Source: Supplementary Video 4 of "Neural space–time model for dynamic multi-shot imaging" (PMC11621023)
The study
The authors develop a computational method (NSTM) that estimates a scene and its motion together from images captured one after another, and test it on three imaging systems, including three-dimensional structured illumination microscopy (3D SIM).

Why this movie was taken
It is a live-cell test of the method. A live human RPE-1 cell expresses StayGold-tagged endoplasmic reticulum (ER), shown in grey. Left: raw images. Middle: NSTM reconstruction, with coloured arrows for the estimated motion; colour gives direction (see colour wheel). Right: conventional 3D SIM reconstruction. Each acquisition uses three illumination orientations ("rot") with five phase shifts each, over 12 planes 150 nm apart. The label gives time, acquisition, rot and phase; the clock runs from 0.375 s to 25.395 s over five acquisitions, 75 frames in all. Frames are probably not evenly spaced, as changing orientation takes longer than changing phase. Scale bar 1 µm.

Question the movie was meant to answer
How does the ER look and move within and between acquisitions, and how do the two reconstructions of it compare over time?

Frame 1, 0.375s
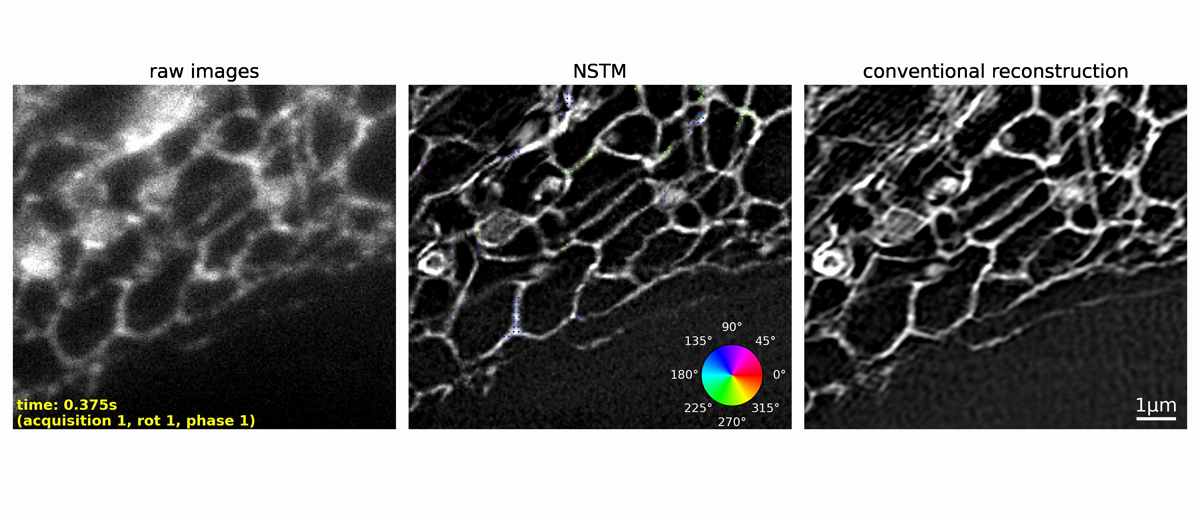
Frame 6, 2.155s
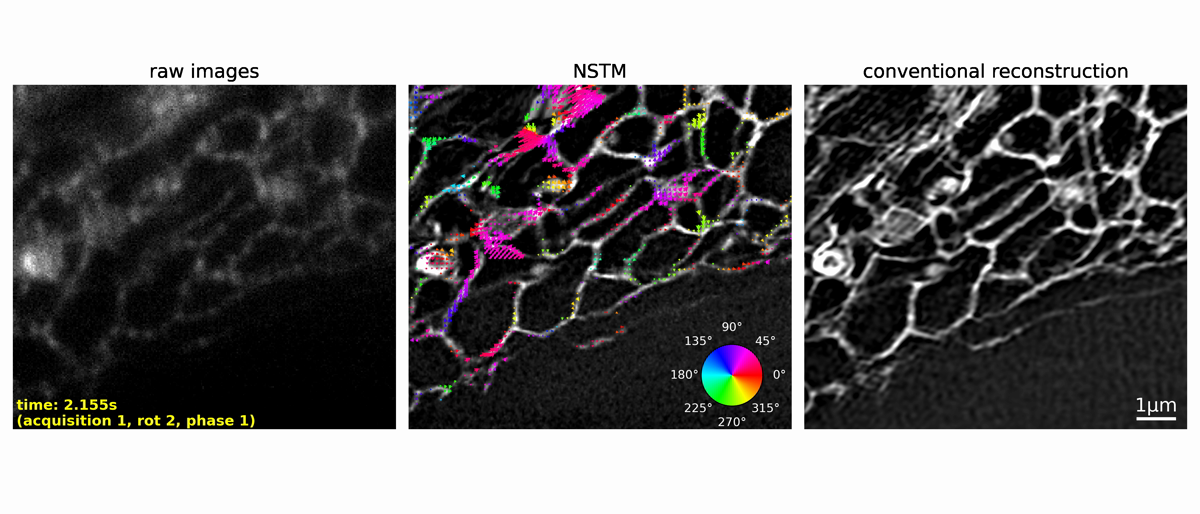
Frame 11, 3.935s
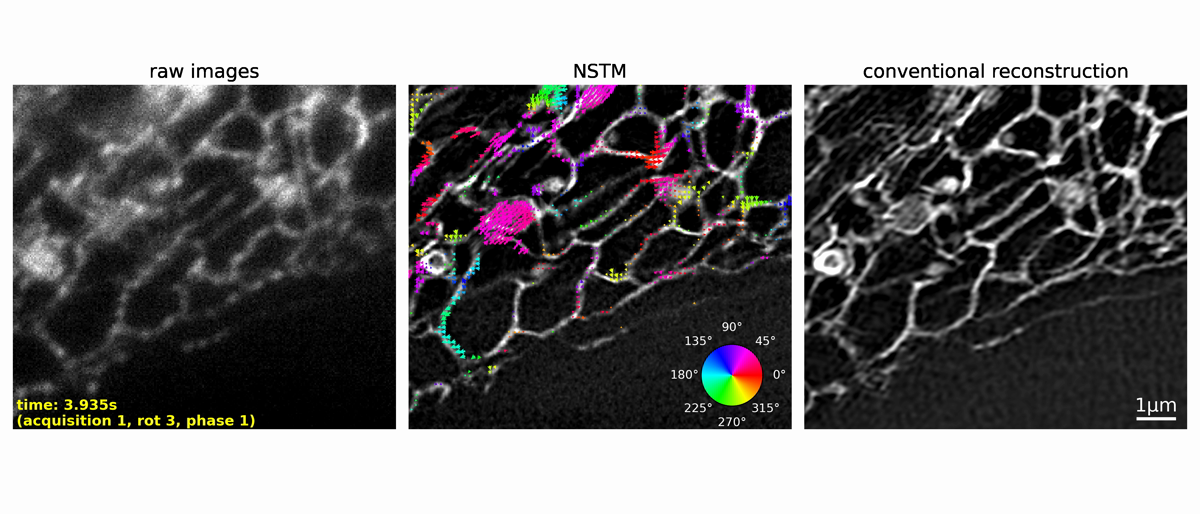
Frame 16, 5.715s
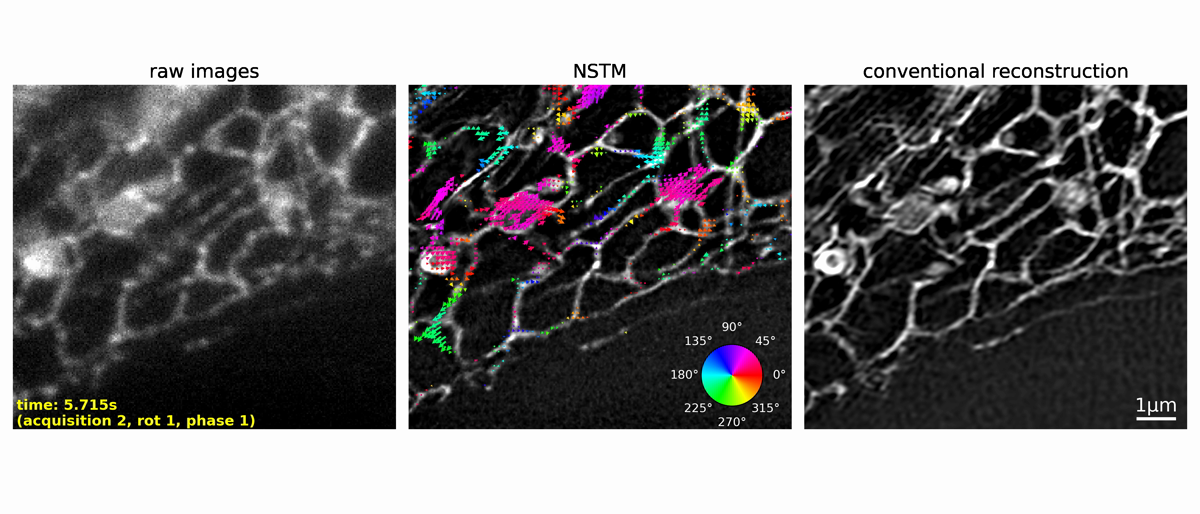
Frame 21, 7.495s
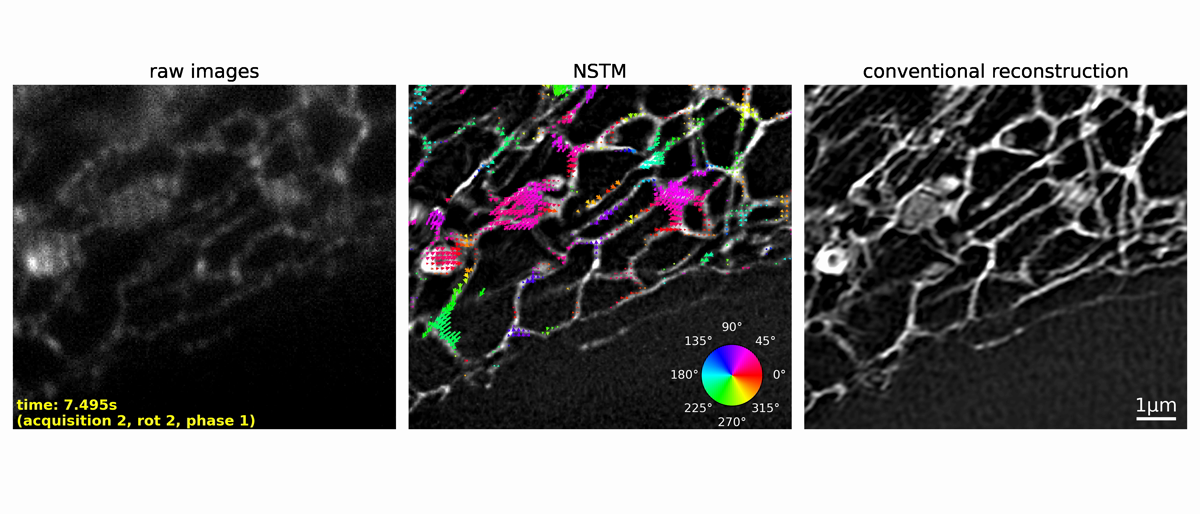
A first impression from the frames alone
Two ER bodies approach, adjoin, separate and rejoin along one line. Seen: the deeper patch travels nearly 1 µm toward the compact body, which stays still, and stops once the two adjoin at about 9 s. They remain together for about 9 s. The compact body then runs out by about 0.8 µm while the patch moves 0.2 µm or less per gap, returns about 0.6 µm, and edges out again. Established: ER membranes wrap organelles and make contacts with them. Inference: a stop exactly at contact, followed by an out-and-back run by one partner, suggests capture and an elastic tether, possibly two ER-wrapped organelles or two membrane domains in contact. Two unrelated journeys that happen to meet remain possible.

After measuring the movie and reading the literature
ER sheet meets small ER knot that lunges
In one cell, once, a small sheet of endoplasmic reticulum (ER) drifted about 1 µm until it abutted a brighter ER knot; about ten seconds later a bright spot at the knot moved out and part-way back, with no clear gap seen, and the cause is unknown.

This is one event, in one cell, in the only ER movie. The tests that would decide a tether - a second label, all 12 planes, microtubule or cutting experiments, more cells - cannot be run here, so any cause is untested.

The first reader saw a sheet-like ER patch travel to a compact body, stop beside it, then saw the body run out and return. To avoid reconstruction artefacts I summed the five phases of each orientation in the raw panel, giving 15 images 1.78 s apart.

The approach is real. The patch moves about 1 µm to the upper right in 9 s (0.75-1.1 µm by three measures; dense flow gives about 0.8), while the body moves 0.1 µm in 18 s and the field drifts under 1 pixel. The gap fills steadily and is unresolved by about 7.5 s. Contact and slowing are close in time, but 1.78 s sampling cannot show that one causes the other. Nor were the two independent: a continuous ER path joined them in the first images.

An excursion is also real, with a caveat. The bright peak moves 0.3 µm by 20.0 s and 0.8 µm by 21.8 s, then is back about 0.45 µm by 25.4 s; optical flow gives 0.6 and 0.45. But at the farthest point the peak is much brighter, another ER node lies alongside and template tracking fails, so it may be a merger. Such excursions appear at three places in the field, but a third of tracks were discarded and windows overlap, so this is not a test of rarity.

Separation is not confirmed. Confined between the bodies, raw signal never falls below 0.80 of the patch from 20 s on, whereas the true gap at the start reads 0.18. The mild dip at 21.8 s and the lack of optical sectioning leave room for partial parting. A seam in the conventional panel suggests two distinct bodies.

The simplest account is a continuous network whose junction is pulled and relaxes. Mid-patch and the node above share the direction, but the front of the patch moves less than its middle and several values failed their check, which does not support a simple elastic link.

The paper does not describe this; Fig. 4c shows the pair side by side and nearly still. Growth and tension-driven retraction of ER (PMC11494354) and catch-release-recatch of mitochondria on ER (PMC11318672) are known. What remains new is this single sequence.

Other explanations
1. Capture plus a specific elastic tether between two ER-wrapped organelles or domains (about 6%). For: slowing near contact; partial return; seam between two bodies. Against: joined before contact; no clear gap reopens; uneven flow; n=1; only ER labelled.
2. Two unrelated movements that meet (about 12%). For: about 10 s between contact and lunge; front patch barely moves. Against: mid-patch shares the later direction, though flow smoothing could create that.
3. Mistaken identity at 21.8 s (about 30% for that time point, compatible with the main account): an incoming ER element merges with the knot. For: brightening, neighbouring node, tracking loss. Against: the peak already moved 0.3 µm at 20.0 s and a bright peak is at (162,176) at 25.4 s.
4. Bodies passing at different depths (about 10%). For: one plane shown, no sectioning in raw. Against: same-orientation patch brightness is broadly stable. Untested.
5. Reconstruction artefact (under 5% for the approach): present in summed raw images. The NSTM view of the lunge is less safe, as NSTM degrades with large local deformation.

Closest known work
PMC11494354 (opened, passages), nearest for the lunge: COS7 ER tips grow at about 1.1 µm/s, often fail to fuse and retract under membrane tension. Same: out-and-back ER movement in seconds. Differs: tubule tips, many events; here a knot beside a patch, once.
PMC11318672 (opened, passages), nearest for meeting and re-meeting: mitochondria on ER tubules in a 'catch-release-recatch cycle'. Differs: two labels, perturbations, true release; here one label and no clear release.
PMC8355327 (opened, passages): ER tubules and junctions oscillate under tension with active events. Differs: established tubules.
PMC8316374 (not opened; abstract opening only): SNX19 tethers endolysosomes to ER and lowers motility.
Left as new: only this one sequence of sheet-like patch abutting a knot that later lunges.

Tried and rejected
- The first gap kymograph's late minima lay behind the patch (1.54-1.64 µm); replaced by a profile confined between the two bodies.
- Rarity count narrowed: 8 of 1504 overlapping windows, 5 at this site, are not independent. The tracker discarded 850 of 2354 windows, which disfavours fast movers; counting all, 18 of 2354, falling by position at 3 sites: this one, the right-hand patch, and (25,333) near the cell edge. Not a significance test.
- The right-hand patch's out-and-back rests on one time point and is a weak control.
- NCC tracks of ring, small node, and body after 18 s jumped; unused.
- Segmentation merges patch and body after contact, so later patch speed rests on NCC.
- Flow gradient as a tether test: not monotonic and partly failed its check; counts against, not for.
- Field drift rejected.

